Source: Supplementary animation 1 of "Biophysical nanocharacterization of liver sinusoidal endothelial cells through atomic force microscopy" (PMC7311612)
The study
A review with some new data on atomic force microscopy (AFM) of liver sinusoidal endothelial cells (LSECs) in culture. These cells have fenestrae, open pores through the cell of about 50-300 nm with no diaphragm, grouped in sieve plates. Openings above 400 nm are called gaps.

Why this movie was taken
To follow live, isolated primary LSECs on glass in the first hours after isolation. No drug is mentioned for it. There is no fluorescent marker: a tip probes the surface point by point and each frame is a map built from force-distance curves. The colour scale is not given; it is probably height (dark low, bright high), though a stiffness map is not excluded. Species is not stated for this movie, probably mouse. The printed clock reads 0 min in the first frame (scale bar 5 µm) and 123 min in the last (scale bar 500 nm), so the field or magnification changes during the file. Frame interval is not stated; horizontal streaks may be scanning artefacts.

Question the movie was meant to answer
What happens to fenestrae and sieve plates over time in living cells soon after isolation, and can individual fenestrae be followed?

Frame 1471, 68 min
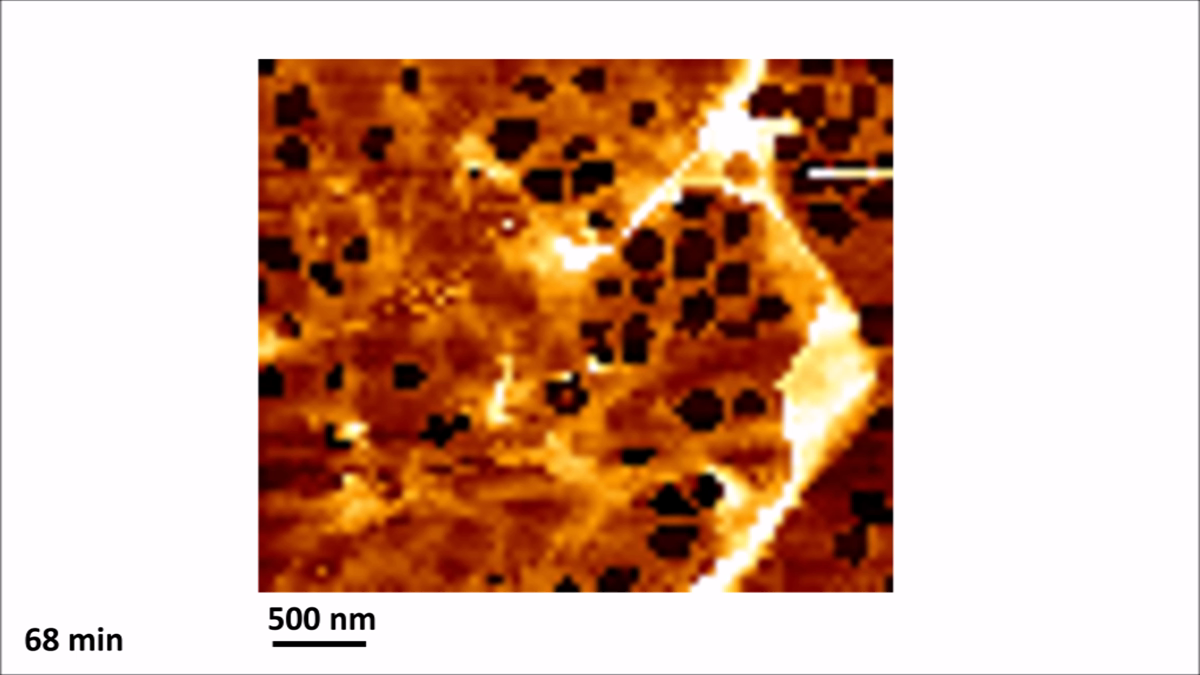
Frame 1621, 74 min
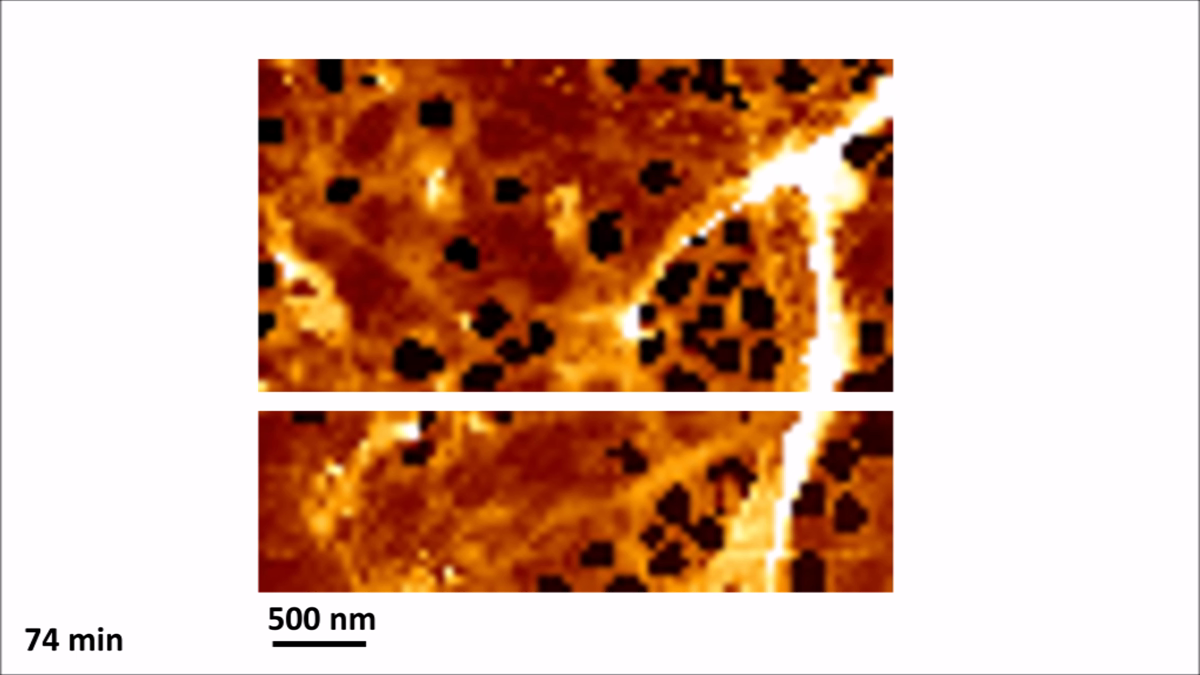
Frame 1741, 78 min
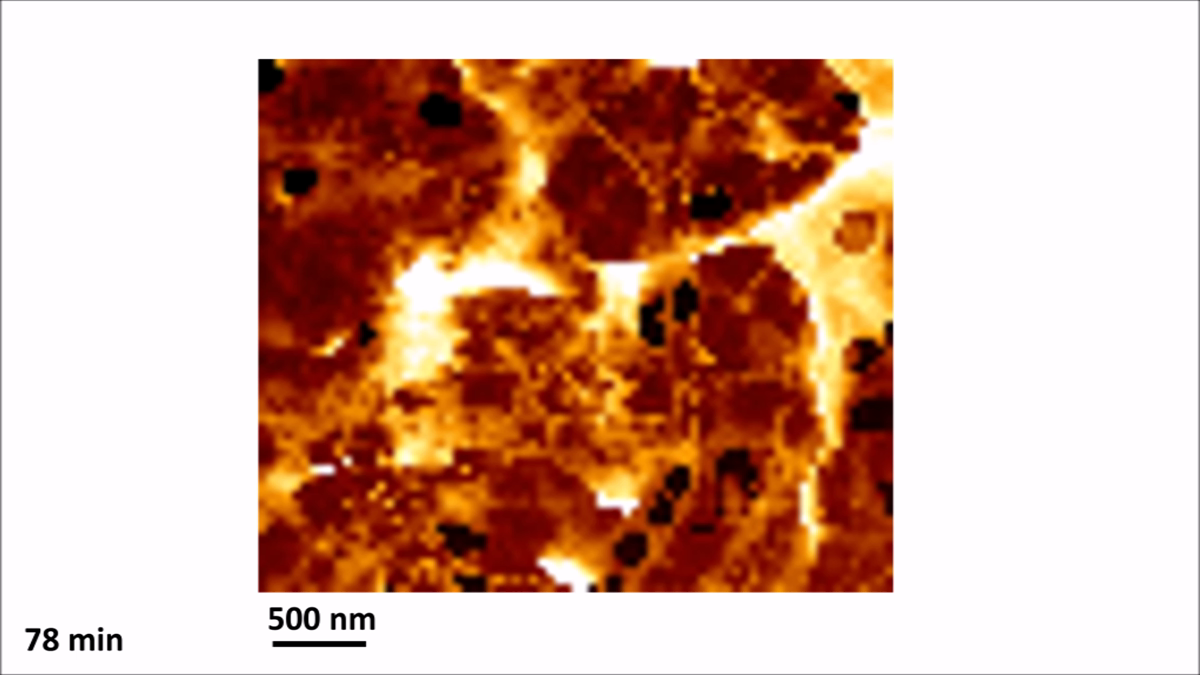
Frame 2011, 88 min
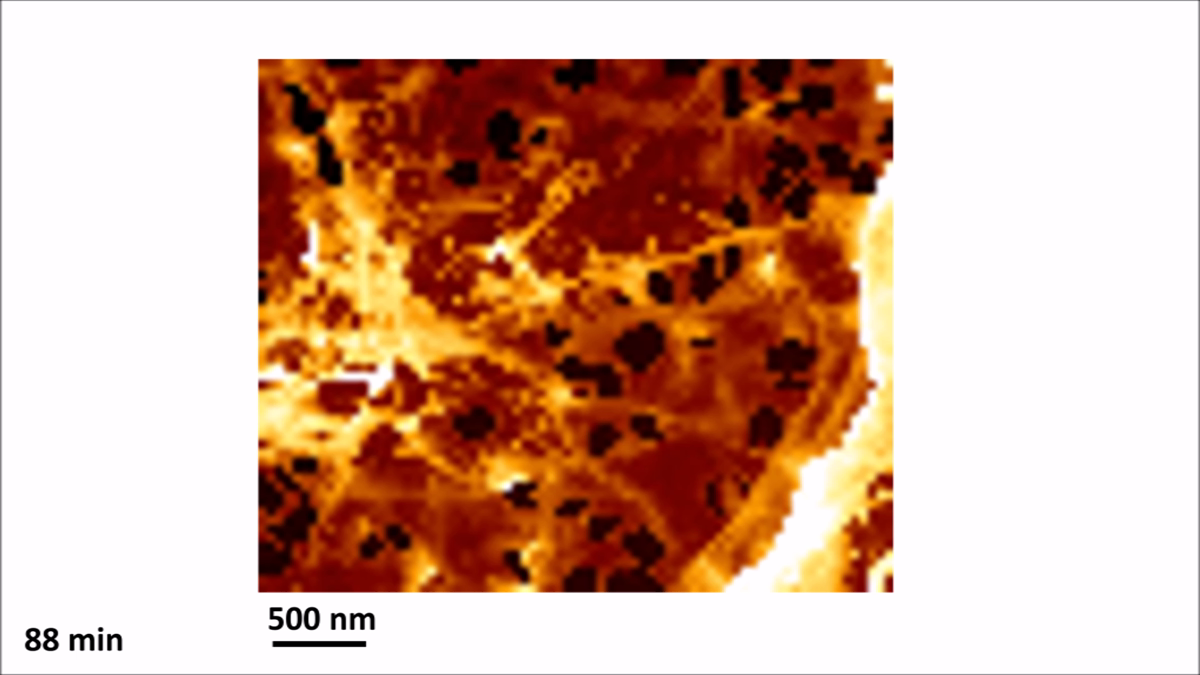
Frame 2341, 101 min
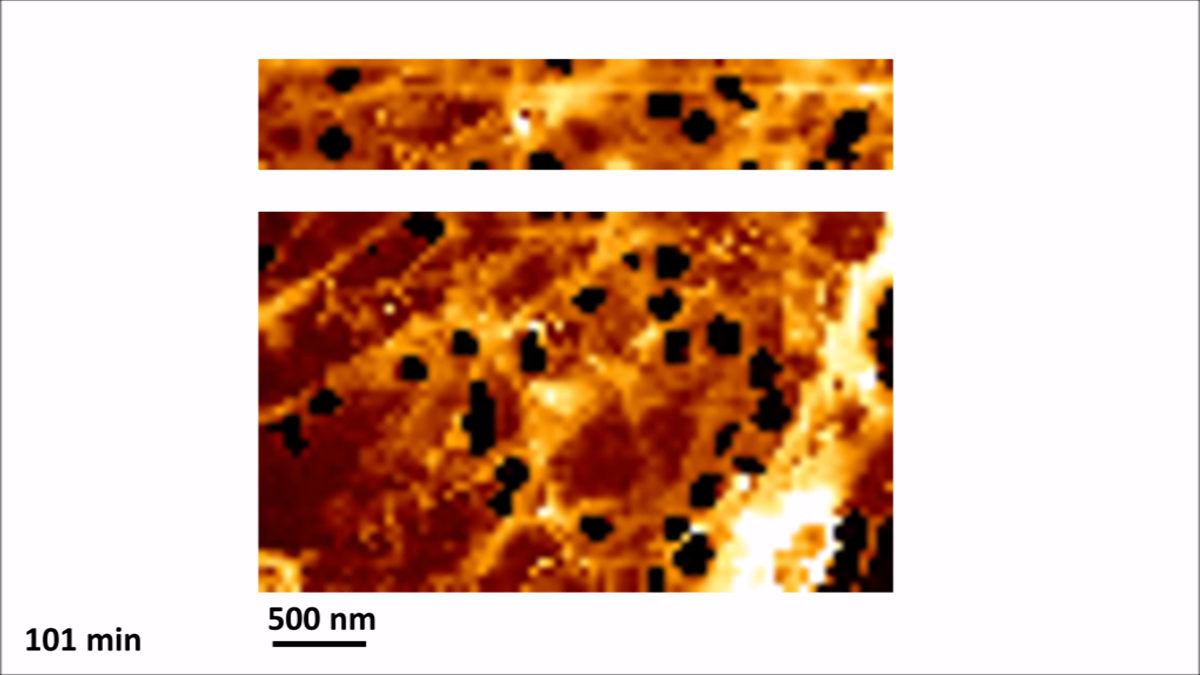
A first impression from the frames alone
Near-total loss of visible fenestrae across the field, then refilling within about three minutes. Seen: openings fall from about 47 at 75 min to 27 at 78 min and 14 at 85 min, then recover to about 45 by 88 min. The early sheet held 50-80 and never dipped like this while plates rearranged. Loss across plates, at the same time as ridges form, suggests a cell-wide event. Inference: a contractile or calcium surge, or membrane spreading. Folds covering pores, flow of sheet through a small field and a response to repeated probing remain possible. A reversible shut-and-reopen episode without a drug would mean LSEC porosity can switch spontaneously within minutes.

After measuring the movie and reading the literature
Liver cell pores mostly vanish, then return
Once, in one roughly 10 square-micrometre patch of a live, untreated liver endothelial cell sheet, about 70% of the visible filter pores disappeared within about ten minutes and most of that density was back about five minutes later, but it could not be shown whether pores truly closed or pore-poor sheet moved through the view.

Fenestrae are open pores through the thin parts of liver sinusoidal endothelial cells. Does a patch of untreated sheet lose nearly all its pores and refill within minutes?

The test that would settle this, following pores as they close, does not work on these maps. After local alignment, chance-corrected pore persistence per map is 0.32-0.37 before the dip and 0.14 during it, but it remains 0.12 afterwards when pores are plentiful. Closure and flow of pore-poor sheet through the window are therefore not separated, and whether the same pores reopen is unknown. There is also no reporter, second channel or wide view at that time.

What is seen is one event in one field. Openings drop from 45 at 75 min to 25-30 at 77-83 min and 13-16 at 84-85 min, then rise to 29-30 at 86-87 and 40-44 at 88-90 min. At the same threshold, 0 of 45 earlier and 0 of 22 later maps is as low. A per-map threshold agrees near the dip. The loosest threshold shows only the deep part, 84-87 min, and a bottom-hat detector failed. The loss is about 71% rather than near-total, and recovery takes 3-5 min to a lower plateau.

Poor imaging is an unlikely sole cause: surviving pores are of ordinary size and noise is not raised, although edges soften by about 17%. Pores beyond the margin are too few to weigh. Bright ridges cover too little area to hide the loss. Flow is the serious rival. From 75 to 80 min the map shifts are small while the count nearly halves, but at 81-87 min they reach about 0.6 um.

Local turnover in a spreading cell remains the best reading, at about 0.55. 'Cell-wide' goes beyond a 10 um2 window, and calcium, myosin and tip effects are untested; the authors do not exclude tip-induced remodelling in a related experiment.

It repeats in 0 of 1 testable movies: the 48 h cells lose pores without refilling. A second fall at 113-123 min here is noisy and unfinished.

The source paper says pores in this movie form and vanish too fast to track; none of its six figures plots it. The nearest paper opened says spreading cells in the first hours open and close whole sieve plates. What is left as new is a single counted example of known behaviour.

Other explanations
(1) Flow or re-framing, pore-poor sheet moving through the window: about 0.3, raised after a check. For: best map shifts grow at 81-87 min, up to 13 pixels or about 0.6 um; the margin drifts right; pores cannot be followed through the dip; at 83 and 84 min only 0.60 and 0.50 of pores have any pore within 390 nm in the next map, roughly what that low density gives by chance, so closure and movement are not separated. Against: whole-map correlation is 0.29-0.43 with shifts of 5 pixels or less from 75 to 80 min, while the count drops from 45 to 25; the margin stays in view.
(2) Imaging artefact (tip, contact, colour offset): about 0.1. For: softer edges (about 17.8 against 21.5), black level and median shift, threshold-95 result. Against: ordinary-size remaining pores; beyond the margin 3-5 pores, 6.4-10/um2, at 77, 78 and 84 min, but on 0.4-0.7 um2 only, with 79 and 83 min showing none, so weak.
(3) Overlapping or thickened sheet covering pores: about 0.05 alone. Bright area is 0.043-0.059 against about 0.05 before; thin cover giving dark-red patches is not excluded.
Triggers, not alternatives: tip probing (the authors cannot exclude remodelling from poking, said of ESM 3) and a calcium or actomyosin pulse. Both untested.

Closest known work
Nearest: PMC8473804 (opened, passages): in the first hours after isolation spreading LSECs open and close individual fenestrations and whole sieve plates. Same behaviour in words; left as new is one counted loss-and-refill over about 15 min in one 10 um2 field. PMC7311612 (opened, source): rapid formation and disappearance in this movie; no count. PMC5554186 (opened): live AFM, pore density varies with time at cell edges where actin rebuilds rapidly; number did not change significantly at 16-24 h; antimycin closes pores over 60 min. Differs: no spontaneous dip and refill in the parts read. PMC9456121 (opened, passages): drug-tuned, reversible porosity from about 0 to 12% by the ROCK pathway; differs in being drug-driven, read by SIM and SEM. PMC12781066 (opened, passages): pores open, close and migrate, lifespan about 20 min; count not significantly different between start and end of 60 min. PMC11556108 (opened, passages): early defenestration reversible with cytochalasin B. The 2019 Hepatology paper and the 2019 spectrin paper, the likeliest places for the same result, were not found in the open collection and not read.

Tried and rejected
Bottom-hat detector: fails on maps with plain pores at 88-112 min. Low thresholds: single-map false dips from black-level drift; threshold 95: misses the first step. Per-map threshold: fails in some early maps, used only around the dip. Pore-mask translation: correlation 0.13-0.44, so individual pores cannot be named. Block-wise tracking and old-place/new-place overlap: do not separate closure from flow, since persistence stays low after the dip. Margin segmentation is partial, so near/far comparison is indicative only. The 113-123 min fall is not counted as a repeat.

